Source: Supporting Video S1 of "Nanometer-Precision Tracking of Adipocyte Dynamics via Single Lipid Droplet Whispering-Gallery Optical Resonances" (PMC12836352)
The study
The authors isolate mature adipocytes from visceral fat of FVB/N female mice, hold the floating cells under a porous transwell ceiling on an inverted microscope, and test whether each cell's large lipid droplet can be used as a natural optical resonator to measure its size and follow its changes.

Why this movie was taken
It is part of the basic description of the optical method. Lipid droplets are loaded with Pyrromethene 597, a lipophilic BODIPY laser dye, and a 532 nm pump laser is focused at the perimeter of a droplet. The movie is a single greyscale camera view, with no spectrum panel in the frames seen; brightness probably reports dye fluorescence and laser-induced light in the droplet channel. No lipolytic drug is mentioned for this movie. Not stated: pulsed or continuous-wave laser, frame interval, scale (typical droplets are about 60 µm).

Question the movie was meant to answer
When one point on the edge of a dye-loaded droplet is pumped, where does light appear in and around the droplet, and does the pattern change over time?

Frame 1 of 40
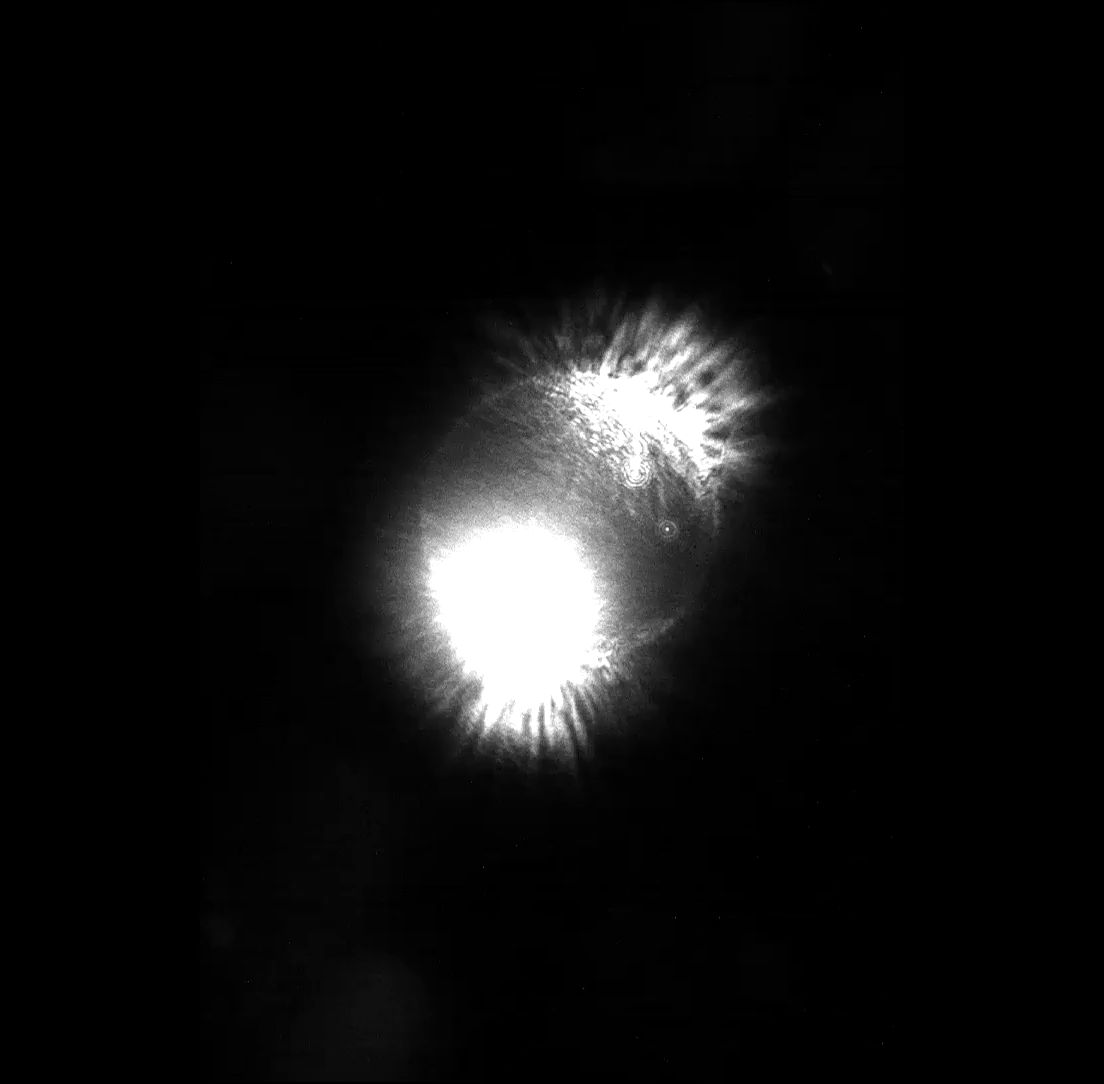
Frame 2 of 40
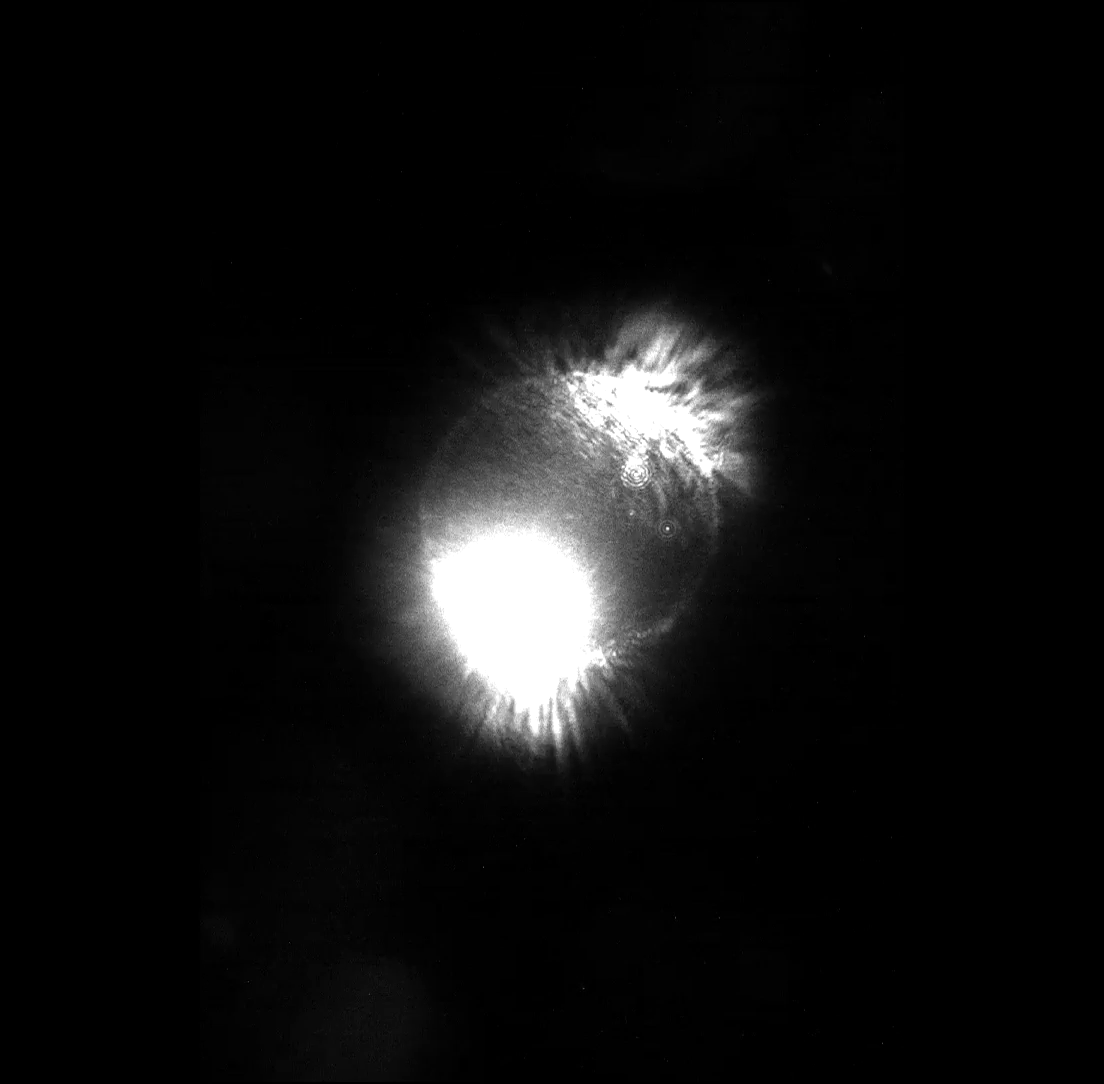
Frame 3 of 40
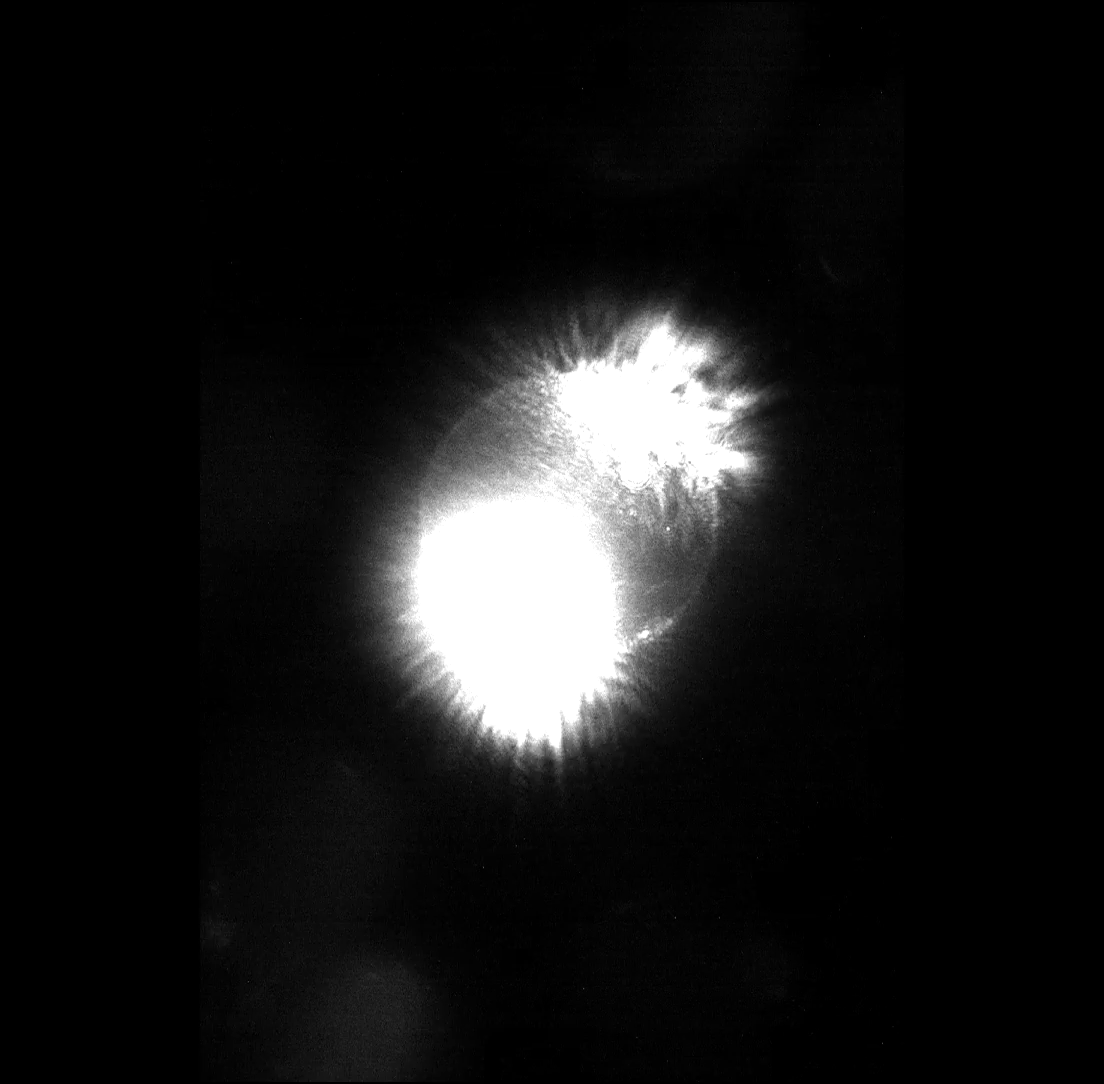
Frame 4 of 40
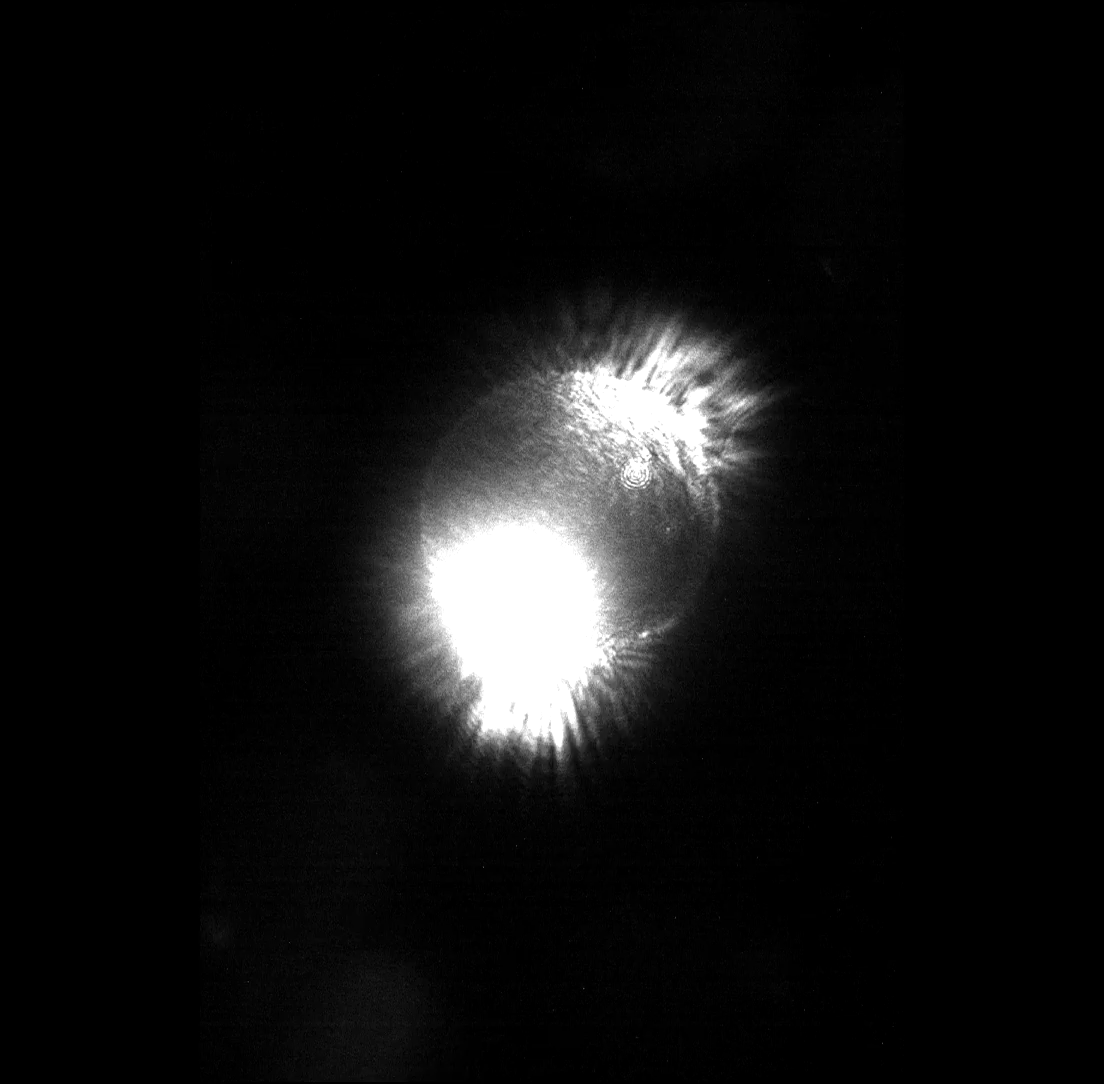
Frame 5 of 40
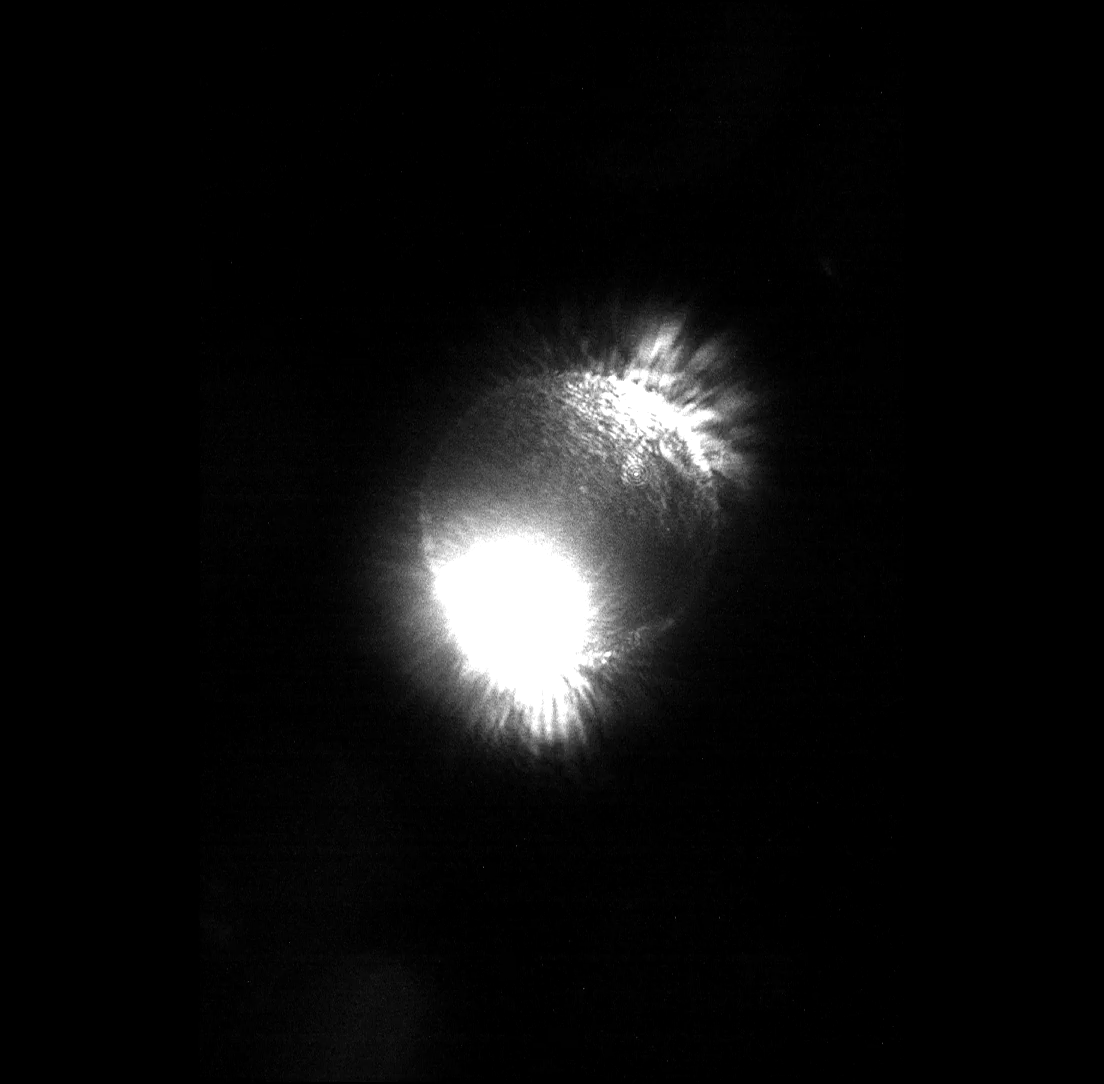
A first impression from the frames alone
Brightness steps and crisp but uncorrelated streaks look like single light pulses per frame, with two pulses in frames 3, 24 and 35. Seen: the whole field takes essentially two levels, about 1x and about 2x. The 2x frames lose about a fifth to a third of their streak contrast. Ordinary frames are redrawn every time yet look crisp. Established: adding two equal, independent speckle patterns lowers contrast by about 29%, while a pattern that flickers during a long exposure would already be washed out in ordinary frames. Inference: each frame may freeze one short pump pulse, and occasional frames catch two. This explains the factor of two, the smoothing and the sharpness together. It improves on the notes' 'double exposure' and on their puzzle of flicker faster than the frame interval. The smaller joint rises and falls would then be pulse-energy jitter. The spacing (21 and 11 frames) is close to multiples of 10 to 11, as a camera-laser beat might give, but an expected event near frames 13-14 is missing. If correct, the redrawing could come from changes in the laser or emission modes between pulses, with no cell motion needed.

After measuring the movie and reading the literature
Three brighter frames probably caught two laser pulses
Three of 40 frames in this one movie of a laser-lit fat droplet hold about twice the usual light, and the changing part of their pattern is smoothed as if two independent pictures had been added; a camera catching two laser pulses instead of one is the likeliest cause, though the laser used was not recorded.

The link from the bright frames to laser pulses could not be tested directly: the paper does not name the laser used in Video S1, no trigger or exposure record was available, and the only other movie has no pump light. What follows concerns one droplet in one movie.

A fat cell's droplet is pumped at one edge. Light appears as a saturated blob there, a second patch on the far side, and radial streaks outside both. In 3 of 40 frames (3, 24, 35) the light is 1.86, 1.96 and 2.10 times ordinary; the other 37 stay between 0.82 and 1.14. Neighbouring cells brighten too, so total light changed, not the droplet.

The streaks mostly recur: raw patterns correlate 0.72 to 0.95 at any delay, contrary to the first description. Only the departure from the average is renewed each frame, with no memory over 33 neighbouring pairs. In 3 of 3 bright frames that changing part is weaker, at 0.74 of ordinary, against 0.71 for real sums of two ordinary frames; no ordinary frame falls below 0.82. By single region the result is noisier: 7 of 12 values lie below every ordinary frame, and one lies above 7 of 37. A single stronger pulse or a display change would leave the ratio near 1.

So each bright frame appears to hold two independent frames' worth of light. That it holds two pulses is inference. If exactly one pulse was added, a factor of two means one pulse per ordinary frame. The 20 Hz laser described in the paper and a frame period near 54.7 ms with short dead time reproduce frames 3, 24 and 35, including the missing event near 13-14. But 36% of all triples can be fitted this way, and without dead time the model fails. The stated 0.5-5 s exposures speak against one pulse per frame, unless this movie was taken faster.

Merged frames would give the same step and contrast. A steady laser would need flicker shorter than about a tenth of the exposure, which would wash out more than half of the contrast; the measured fluctuations strain this but do not exclude it. Streaks resembling these appear in a supplementary still beside sharp spectral lines, which favours pulsed lasing.

Counting single and double shots from speckle contrast is already practised at X-ray lasers. Why the pattern partly redraws is untested; no cell activity is needed. The lesson is practical: do not read these brightness steps as droplet dynamics. Raw frame times would settle it.

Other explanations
1) Two camera frames merged, or exposure doubled, under the pulsed laser with more than one pulse per ordinary frame (about 7%). Gives the same 2x and 0.71; argued against only by strong, skewed fluctuations (control). 2) Steady (CW) laser with a doubled exposure or merged frames (about 9%). New test: residual lag-1 excess is 0.027, upper limit 0.054. For back-to-back exposures and exponentially decaying flicker this needs a flicker time of at most about a tenth of the exposure, which keeps at most about 0.42 of the contrast. Measured fluctuation is about 0.2 typically and up to 0.46, so the unaveraged contrast would be about 0.5-1.1: strained, not excluded. Gaps between exposures would relax the limit. CW pictures in Figs 2c and S7 show a smooth band. 3) One pulse of double energy (about 2%): contrast ratio should be near 1, seen 0.74; 2x lies far outside the 7.6% jitter. 4) Display or gain change, saturation or noise (about 1%): scaling keeps relative contrast; effect is in unsaturated pixels at three smoothing scales. 5) Cell or droplet change (<1%): lasts one frame and neighbouring cells change too.
Why part of the pattern redraws (pump speckle, emission modes or motion) is untested.

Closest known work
Nearest: PMC7081363 (opened at passages). An X-ray laser study that adds two pulses in one picture and uses the drop in speckle contrast (0.74 single, 0.48 double) to tell single-shot from double-shot illumination. Same logic; differs in wavelength, sample and deliberate pulse pairs. PMC4997259 (opened at passages): dye-laser emission changes from pulse to pulse near threshold; spectra, not spatial patterns or cells. PMC12836352 (source, opened): same movie, no pulse counting. PMC7048813 (opened at passages): not this effect. PMC8933569, PMC4663759, PMC4904273 (abstract openings only): summed speckle frames; shot-to-shot random-laser fluctuations. What is left as new is only the application to this movie, a technical note. None found in 10 searches reports it for lipid droplets.

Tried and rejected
Row-band profiles for a rolling-shutter split: no factor-two step in 3 bright frames, but ordinary bands deviate by up to 37%, so only large splits are excluded. The ring and spot near the exit flicker but are partly clipped in bright frames, so they cannot count pulses. Raw streak contrast is dominated by the recurring pattern. Frame 35 looked too bright for a two-pulse sum (quantile 0.999) before black-offset correction and ordinary after it (0.82). My first version called the one-pulse reading fully supported; I lowered it because merged frames give the same step and contrast.

